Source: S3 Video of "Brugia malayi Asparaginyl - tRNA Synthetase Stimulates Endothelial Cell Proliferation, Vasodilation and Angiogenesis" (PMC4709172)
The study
The authors test whether a recombinant protein from the filarial parasite Brugia malayi, asparaginyl-tRNA synthetase (rBmAsnRS), affects endothelial cells and blood vessels, and compare it with vascular endothelial growth factor (VEGF). They use a human endothelial cell line and chick embryo vessels.

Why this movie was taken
It is the VEGF (10 ng/ml) recording of the vessel-width assay; companion movies show the control and rBmAsnRS (10 ng/ml). The shell of a fifth-day chick egg was cut open to expose the area vasculosa (the paper also calls the preparation chorioallantoic membrane), and a paper disc soaked in the test solution was placed directly on the vessels. The same field was filmed in colour for 20 min, and the width of a fixed portion of vessel was measured at 0, 5, 10, 15 and 20 min. Single panel; no fluorescent marker or stain is described. No clock or scale bar is visible in the two frames seen; magnification is not given for this assay, and exact frame timing is unknown.

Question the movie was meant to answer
Does the width of the blood vessels change during exposure to VEGF, and if so, how and where?

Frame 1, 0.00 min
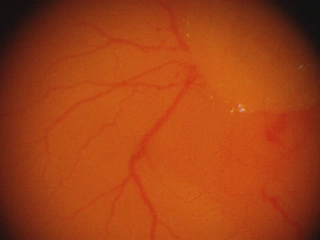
These vessels belong to the extraembryonic circulation of a five-day chick embryo, in which the beating heart drives blood through branching trunks and fine vessels that carry nutrients and gases. Haemoglobin in the red cells provides the contrast, so the visible width is that of the blood column rather than the vessel wall. Endothelium lines each tube, and at this age the larger vessels probably have only a sparse, immature mural-cell coat, so calibre should depend on pressure and flow as well as active tone.

In pig coronary arterioles, VEGF acts through endothelial VEGFR2 and nitric oxide to relax the wall (PMC9820654); it can also loosen junctions and make the wall leaky. Sprouting takes many hours, so a 20-minute assay tests calibre, not growth.

At the start the network is blood-filled: a main trunk runs from the edge of the pale area, probably the soaked disc, and forks into tapering branches, while thinner side branches spread away from it. The embryo itself lies partly under the disc. Its head shows as rounded swellings crossed by fine vessels, and the dark, curled structure between head and disc edge is almost certainly the looped heart, filled with blood: a structure of the same form, beside the embryo's head, visibly beats in the companion rBmAsnRS movie. One frame shows neither flow nor a response, so these widths are the baseline.

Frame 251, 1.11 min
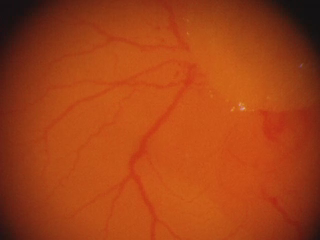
The vessels hold their calibre through the first minute: the trunk keeps nearly the same width from the disc to its fork, and the side branches stay filled, with no widening or narrowing beyond frame-to-frame variation. VEGF from the disc must first diffuse through the overlying membrane to the endothelium, and in other vessels the calcium and nitric oxide response then takes perhaps a minute or more to relax mural cells, so an unchanged width is compatible with a response still to come, or with none. Vessels and disc edge shift together by a small fraction of the trunk's width, so the egg or camera probably moved.

The clearest change is in the heart at the disc margin. Its lower chamber, full of blood at the start, pales by about 0.6 min, and by 1.1 min a curved limb that reaches the disc edge has filled, with a sharper outline. Blood is moving between parts of the cardiac loop, as it should in a working heart, but frames this far apart catch single phases and cannot follow one beat. This is blood inside the heart, not VEGF-induced leakage.

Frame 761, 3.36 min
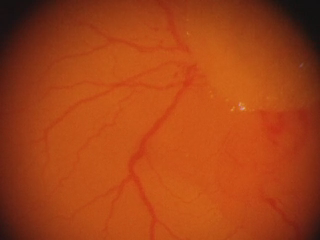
The vessels still show no clear calibre response after more than three minutes with VEGF: the trunk keeps its width down to the fork, and its daughter branches stay filled. Fine side branches look somewhat crisper and can be followed further, which could mean better filling. A small focus change as the membrane settles explains it equally well, so I would not call it dilation. In other vessels nitric oxide relaxation can develop within minutes; here, slow delivery through the membrane, little resting tone to release, or a weak response could each account for stable widths.

The heart's lower chamber fills to its densest at about 1.5 min, then pales by about 2.5 min and stays nearly unchanged afterwards. Since a working heart fills and empties many times a minute, a chamber that looks still probably means that successive frames catch the same phase of successive beats; a stalled heart would look the same. The embryo and the vessel that dips under the disc edge slide about a quarter of a trunk width toward the trunk while the disc stays put, so the membrane is moving beneath it. Nothing spreads from the trunk to suggest leakage.

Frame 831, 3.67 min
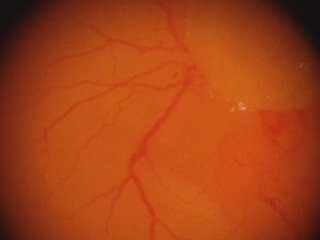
The vessels show no measurable calibre change over these roughly 20 seconds: the trunk keeps its width from the disc margin to the fork, and its daughters stay filled. If VEGF is relaxing mural cells by now, the effect is still below what this view can resolve, and so short an interval cannot rule out a slow response.

The finest branches vary in clarity without a consistent trend. Some on the side away from the disc look slightly crisper, while a thin vessel at the edge of the embryo's head becomes harder to follow. This favours small focus changes from membrane movement over the better filling I considered earlier, although local redistribution of flow remains possible.

The heart keeps its curled outline against the disc edge with no visible change in filling, so it is still being caught at one phase of its beat or is contracting very little. There is no sign of bleeding.

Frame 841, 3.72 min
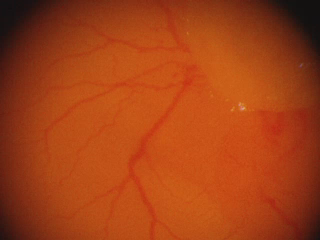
The vessels do not visibly change over these three seconds: the trunk keeps its width from the disc margin through its bend to the fork, and both daughters remain filled. Any VEGF-driven relaxation of mural cells would be expected to build over tens of seconds to minutes, so this interval mainly shows how much the apparent width varies without a sustained response. Heartbeats could add small pulsations, but frames this far apart cannot resolve them.

The fine branch leaving the trunk's bend and the faint vessels around the embryo's head lose contrast together, while the trunk stays filled. The whole field dims briefly at the same moment, so this rapid, shared fading fits exposure or image noise better than capillaries closing or emptying. The heart beside the disc dims with everything else and keeps its outline, so there is no evidence of a change in its filling, or of leakage.

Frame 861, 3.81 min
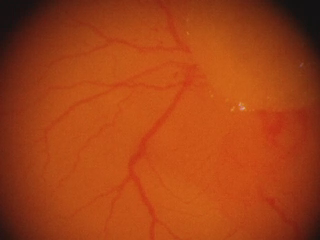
The vessels hold their calibre over these five seconds: the trunk stays equally wide from the disc margin through its bend to the fork, and both daughters remain filled. No relaxation of the vessel wall is therefore resolvable yet, nearly four minutes into VEGF exposure.

The fine branch leaving the trunk's bend, which had just faded, can be traced again into its thin arc, and several twigs on the side away from the disc can be followed further. Recovery within seconds, without widening of the vessels that feed them, supports the earlier reading that these capillaries had not closed. Slight focus change or image noise is the likelier cause, although brief fluctuations in red-cell filling cannot be excluded. The faint vessels at the embryo's head do not sharpen in step, as would happen if the curved membrane tilted slightly.

The heart keeps the same filled outline at the disc edge, with no visible emptying or filling and no sign of bleeding.

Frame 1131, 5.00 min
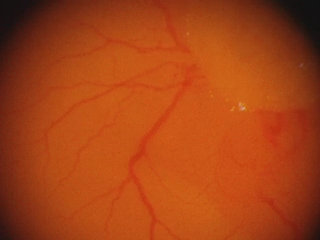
At five minutes, the first scheduled measurement after baseline, the vessels show no clear calibre response to VEGF. The blood column of the trunk above the bend and of its larger daughter is within about 2% of its starting width, too little to call dilation in vessels this soft-edged. If nitric oxide is relaxing the wall, the effect remains below what can be judged here; low resting tone or limited VEGF delivery could explain that.

Fine twigs on the side away from the disc, and faint vessels at the embryo's head, are easier to trace, but their contrast rises and falls over the interval while the network shifts slightly. Membrane movement through focus is therefore likelier than steady capillary recruitment.

The embryo and the vessel entering the disc margin from above keep sliding slowly toward the trunk, by about a fifth of a trunk width, while the disc stays in place. The heart moves with them and shows no clear change in filling, so its beat is still not resolved. Nothing spreads into the surrounding membrane to suggest leakage.

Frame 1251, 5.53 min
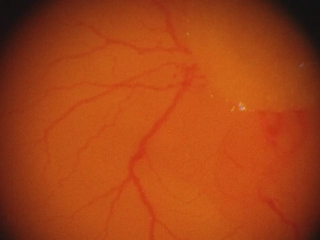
The vessels show no sustained calibre change in the half-minute after the first measurement point, so any VEGF-driven relaxation of their walls is still unresolved. The trunk keeps its course and its width from disc margin to fork, with neither constriction nor dilation beyond the scatter between neighbouring frames. Many fine twigs become crisper at the end without wider feeders, which fits better focus.

The thin vessels away from the disc fade and return without widening, so this is not evidence of steady capillary recruitment.

The heart holds the same pale, curled outline beside the disc, its chambers neither visibly filling nor emptying. Such steadiness would arise if the frames repeatedly catch one phase of a very regular beat, though weak contraction remains possible. There is no sign of bleeding or of VEGF-induced leakage.

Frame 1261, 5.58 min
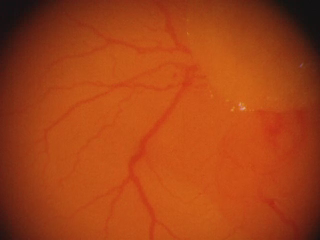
The vessels hold their calibre over these three seconds, so the wall shows no resolvable response to VEGF. The trunk stays filled and about equally wide from the disc margin through its bend to the fork, with nothing to suggest constriction. A wall relaxing or contracting under nitric oxide or calcium signals would be expected to change over a longer interval than this.

The fine branch leaving the bend can be followed further along its arc, while the thin vessel at the edge of the embryo's head becomes harder to trace. These opposite changes, without any change in the feeding trunk, fit slight tilting of the membrane through focus or image noise, although brief shifts in red-cell filling between capillaries remain possible. The heart looks slightly softer but keeps its extent and filling, so there is still no evidence of leakage.

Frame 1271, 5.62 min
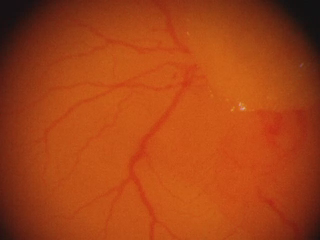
The vessels again show no calibre response over these two to three seconds. The trunk stays filled and equally wide from the disc margin through its bend to the fork, and the daughters keep their taper, so VEGF has not produced any wall relaxation that can be resolved here.

On the side away from the disc, the longer side branch keeps its course and width, but its terminal twigs blur and are harder to follow. The arc leaving the trunk's bend and the thin vessel at the embryo's head also lose contrast, so the arc's recent gain in clarity was not lasting capillary filling. Fading of the thinnest vessels while their feeders stay full fits focus or image noise better than closure, although a brief drop in red-cell content could look similar.

The heart keeps its outline and extent at the disc edge, without a resolvable change in filling and with no sign of bleeding or leakage.

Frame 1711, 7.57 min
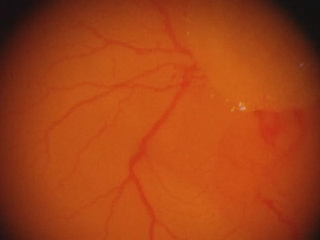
The vessels still show no sustained dilation after about two more minutes with VEGF. The trunk stays filled and its blood column stays within about 2% of its starting width above the bend, so neither relaxation nor constriction is supported. Low resting tone could leave little for nitric oxide to relax.

The thin arc leaving the trunk's bend is now traceable through its curve, and twigs away from the disc are crisper. Without wider feeders, sharper focus remains likelier than capillary recruitment. The vessel above and the trunk have both slid further out from the disc edge and their ends now nearly meet, which suggests that they are one continuous channel whose turn is hidden under the disc.

The heart changes more clearly: from about 6.5 min its limb at the disc edge and its lower chamber hold denser blood, and the side facing the trunk is more sharply bounded. Either the heart is filling more, or the frames now catch a slightly different phase of each beat. The blood stays inside the cardiac outline, so this is neither oozing nor VEGF-induced leakage from the trunk.

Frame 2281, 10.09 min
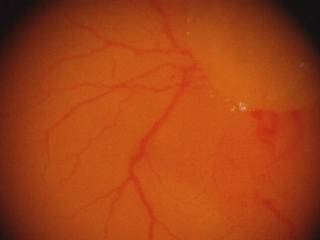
At ten minutes, the second scheduled measurement after baseline, the vessels still show no clear dilation with VEGF. The trunk keeps its course and stays filled from the disc margin to the fork. The blood column above the bend and in the larger daughter remains within about 2% of baseline, so neither constriction nor relaxation is supported.

The main event is mechanical. The vessel above the trunk slides further out from under the disc and, between about 8.9 and 10 min, the curved link joining it to the trunk comes into view, so blood runs through one bent channel rather than through two separate vessels. The embryo moves with the membrane: head, heart and the vessel beyond the head all shift together toward the trunk by about a quarter of a trunk width, while the disc edge stays put. The membrane is being pulled or is relaxing beneath the disc.

The arc leaving the bend fades by the end while a thin vessel at the embryo's head becomes clearer, which again favours slight tilt over capillary recruitment or closure. The heart's chambers stay dense and well bounded, with nothing spreading from them or from the trunk to suggest leakage.

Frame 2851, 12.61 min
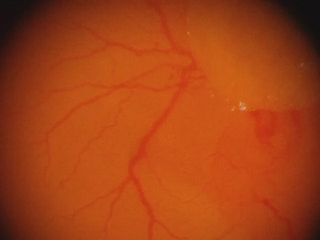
The vessels still do not dilate after more than twelve minutes with VEGF. The trunk stays filled from disc margin to fork, and both daughters keep their taper. The blood column above the bend stays within about 2% of its starting width, too little to suggest nitric oxide relaxation.

The small vessels crowded at the disc margin and the long twigs on the far side are crisper at the end, as are the trunk's thinner daughters. Sharpening across vessels of several sizes, without wider feeders, fits the membrane returning to focus better than capillary recruitment, although better red-cell filling could add to it. More of the curved link between the upper vessel and the trunk is exposed, because the membrane and embryo keep sliding toward the trunk relative to the disc at nearly the same slow pace.

The heart stays densely filled, with a paler gap between its limbs and a dense lower bend, and changes little until its limb at the disc edge starts to pale at the very end. Its blood remains within the cardiac outline, with no sign of bleeding or VEGF-induced leakage.

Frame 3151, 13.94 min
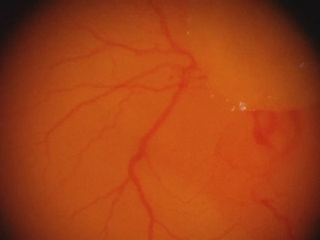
The vessels still show no dilation as they near fourteen minutes with VEGF. The trunk stays filled and nearly the same width from disc margin through bend to fork, and both daughters keep their taper, so any nitric oxide relaxation remains below what can be judged here.

The arc leaving the bend is again traceable through its curve, while the small vessels crowded at the disc margin and the outer ends of far-side twigs soften. Opposite changes without wider feeders again fit slight membrane tilt better than capillary recruitment, although shifting red-cell filling could contribute.

The heart, almost unchanged for ten minutes apart from gradual darkening, now appears to empty and refill. Its lower chamber pales by about 12.9 min and its limb at the disc edge by 13.5 min; the lower chamber then fills to its densest at 13.9 min, leaving a paler gap between the limbs. The change is smooth and far slower than a normal beat (about 2.5 per second in younger chick embryos, PMC3402486). The frames therefore probably catch successive beats at a steadily shifting phase, as a strobe would; a genuinely very slow contraction cannot be excluded. Blood moves within the heart, and nothing leaks from the trunk.

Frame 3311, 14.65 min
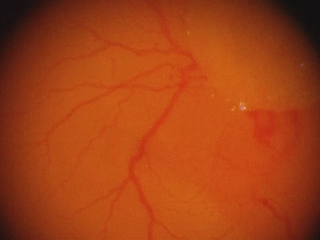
The vessels still hold their calibre as the 15-minute measurement approaches. The trunk keeps its width from the disc margin through the bend to the fork, and both daughters keep their taper, so VEGF has caused no wall relaxation that can be judged by eye. Far-side twigs and the small vessel stub at the disc margin become crisper only at the end, without wider feeders, which again fits focus or image processing better than capillary recruitment.

The heart continues the sequence over these 40 seconds. After the lower chamber peaks, the limb reaching the disc edge fills, densest at about 14.2 min, and the lower chamber then pales. In the first two minutes the limb filled before the lower chamber; here the order is reversed. Blood would hardly run backwards through the loop, but a regular beat sampled by sparse frames can appear to run either way, depending on whether each frame falls slightly earlier or later in the beat. This favours an ongoing regular heartbeat over a slow contraction. The blood stays inside the heart, so this is not evidence of VEGF-induced leakage.

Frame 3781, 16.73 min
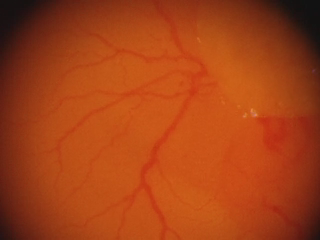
The vessels pass the 15-minute measurement with no visible dilation under VEGF. The trunk stays filled from disc margin to fork, and its daughters keep their taper. The blood column is within about 4% of baseline in the trunk above the bend and in the larger daughter, a drift too small to separate from focus and movement. The final jump carries vessels, embryo and disc together by about two trunk widths, so the egg or camera moved and the network did not contract.

The heart passes through another apparent cycle. The lower chamber is palest at about 15.4 min and the limb at the disc edge at 15.7 min; the lower chamber then refills by about 16.1 min and the limb by 16.4 min. The shapes repeat those of the previous cycle almost exactly, about 2.1 min apart. Such exact repetition suits a steady beat seen stroboscopically better than blood drifting in surface fluid, and the true beat rate cannot be read from it. Nothing spreads from the heart or trunk, so VEGF-induced leakage remains unsupported.

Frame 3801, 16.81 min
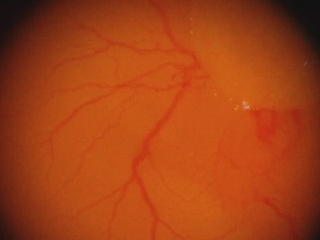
The vessels do not change calibre over these five seconds. The trunk stays filled and about equally wide from the disc margin through its bend to the fork, and the daughters keep their taper, so VEGF-driven wall relaxation remains unresolved. Trunk, branches, disc edge and embryo all shift back together, most of the way to where they were before the jump, with their spacing preserved, which fits the egg being nudged rather than the membrane sliding under the disc or the vessels contracting. The shift also brings more of the lower daughters and of the vessel beyond the embryo's head into view, so their greater visible length is not growth.

Far-side twigs and the arc leaving the bend blur briefly during the movement and are crisper at the end, without wider feeders, as expected from refocusing rather than capillary recruitment. The heart keeps its extent; the paler gap between its limbs stands out more clearly, probably for the same reason, with no sign of VEGF-induced leakage.

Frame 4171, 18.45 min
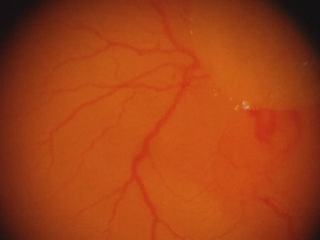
The vessels still show no dilation as the final measurement approaches. The trunk stays filled from disc margin to fork, and its daughters keep their taper; neither relaxation nor constriction by VEGF can be claimed. Far-side twigs remain traceable, while the vessel beyond the embryo's head looks paler and softer without its course changing; slight tilt out of focus or reduced red-cell filling could explain that.

The heart repeats its apparent cycle. The lower chamber is palest at about 17.3 min and the limb at the disc edge at 17.7 min, then the lower chamber refills by 18.05 min and the limb by about 18.3 min. The order and the interval of about two minutes match the previous cycles, which strengthens the case for a steady heartbeat caught at a slowly advancing phase. The heart is therefore probably still pumping, so the unchanged trunk is unlikely to reflect a stopped circulation. The cardiac outline does not enlarge and nothing spreads beyond it, so VEGF-induced leakage remains unsupported.

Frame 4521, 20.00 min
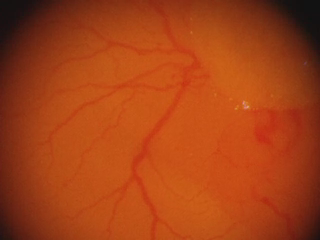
The vessels end the 20-minute exposure to VEGF without clear dilation. The trunk stays filled from disc margin to fork and its daughters keep their taper. Compared with baseline, the blood column is about 2 to 3% wider in the trunk above the bend and in its larger daughter, and about unchanged at the bend and in the far side branch, a difference too small to assign to VEGF. The thin forked vessel at the embryo's head and many far-side twigs become easier to trace at the end, but without wider feeders this again fits focus better than capillary recruitment. Weak delivery, low resting tone or a change too small for these soft edges could each hide a nitric oxide response.

The heart goes through one more apparent emptying and refilling: its lower chamber is palest at about 19.4 min and fills densely again by 20 min, while the limb at the disc edge is still pale. This is the fourth such emptying since 12.5 min, at intervals of about two minutes, as expected if a regular heartbeat is sampled at a slowly shifting phase. Nothing spreads from heart or trunk, so VEGF-induced leakage is still unsupported.

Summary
The beating heart drives blood through endothelial tubes that fork into finer branches in the chick's extraembryonic circulation. Haemoglobin outlines the blood column, so its width depends on pressure, filling and any wall tone. In pig coronary arterioles, VEGF acts through endothelial VEGFR2 and nitric oxide to relax the wall (PMC9820654); it can also loosen junctions.

Here the trunk stays filled and keeps nearly the same width from 0 to 20 min, and its daughters keep their taper. Fine twigs fade and sharpen repeatedly (for example 3.7 to 3.8 and 5.5 to 5.6 min) without wider feeders, which fits focus better than capillary recruitment. The embryo and the vessels nearest the disc slide slowly toward the trunk, and between about 8.9 and 10 min a curved link between the upper vessel and the trunk comes into view.

The embryo's head lies beside the disc, with its looped, blood-filled heart at the disc edge. The heart changes most: it seems to run through a filling cycle in the first 2.5 min, looks still, darkens from 6.5 min, then empties and refills about every two minutes from 12.5 min. These are probably ordinary beats sampled by sparse frames. Nothing visibly leaks from the trunk.

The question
Vessel width does not change clearly during VEGF exposure. At 5, 10, 15 and 20 min the blood column of the trunk between disc and fork, of its larger daughter and of a far side branch stays within about 5% of its width at the start. The trunk above the bend and the daughter end about 2 to 3% wider, well under a pixel, without a distinct onset. The vessel above the trunk is less certain, because glare at the disc edge affects its outline. Neither sustained dilation nor constriction is supported.

The movie answers the question only partly. An artificial 5% widening of these vessels is detectable, so a large response in the visible trunk can be excluded, but soft edges, shifting focus and the missing scale could hide a small one. In the control movie, apparent widths of three vessels drift by about 5% narrower to 17% wider as the field moves and the light changes, so a drift of a few percent cannot be credited to VEGF. One preparation cannot show whether VEGF in general lacks an effect, or whether it reached these vessels.

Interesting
1. The heart's filling sequence runs one way in the first 2.5 min, nearly stops, then runs the opposite way from 12.5 min with a period of about 2.1 min. A regular beat close to a multiple of the frame interval, whose rate shifts slightly, would look like this; a truly slow contraction should not reverse. I am confident that the structure is the heart and fairly confident of the strobe explanation. Whether cooling, the disc or VEGF shifted the rate is unknown; high-speed filming with temperature control and a buffer-soaked disc would tell.

2. The embryo and the vessels beside the disc slide by more than one trunk width while the disc stays put and the trunk's bend moves little, exposing the link to the upper vessel (0 versus 10.1 min). The membrane is probably being stretched or is relaxing beneath the disc, which could alter flow independently of VEGF. I am confident of the unequal movement, less so of its mechanism. Tracking surface beads with a buffer-soaked disc, and without a disc, would test it.

3. The thin forked vessel at the embryo's head is easier to trace at 20 min. Red cells may be entering a poorly perfused capillary, but I favour focus; confidence in recruitment is low. Refocused, high-speed imaging of red-cell flow, with and without a VEGFR2 inhibitor, would test it.

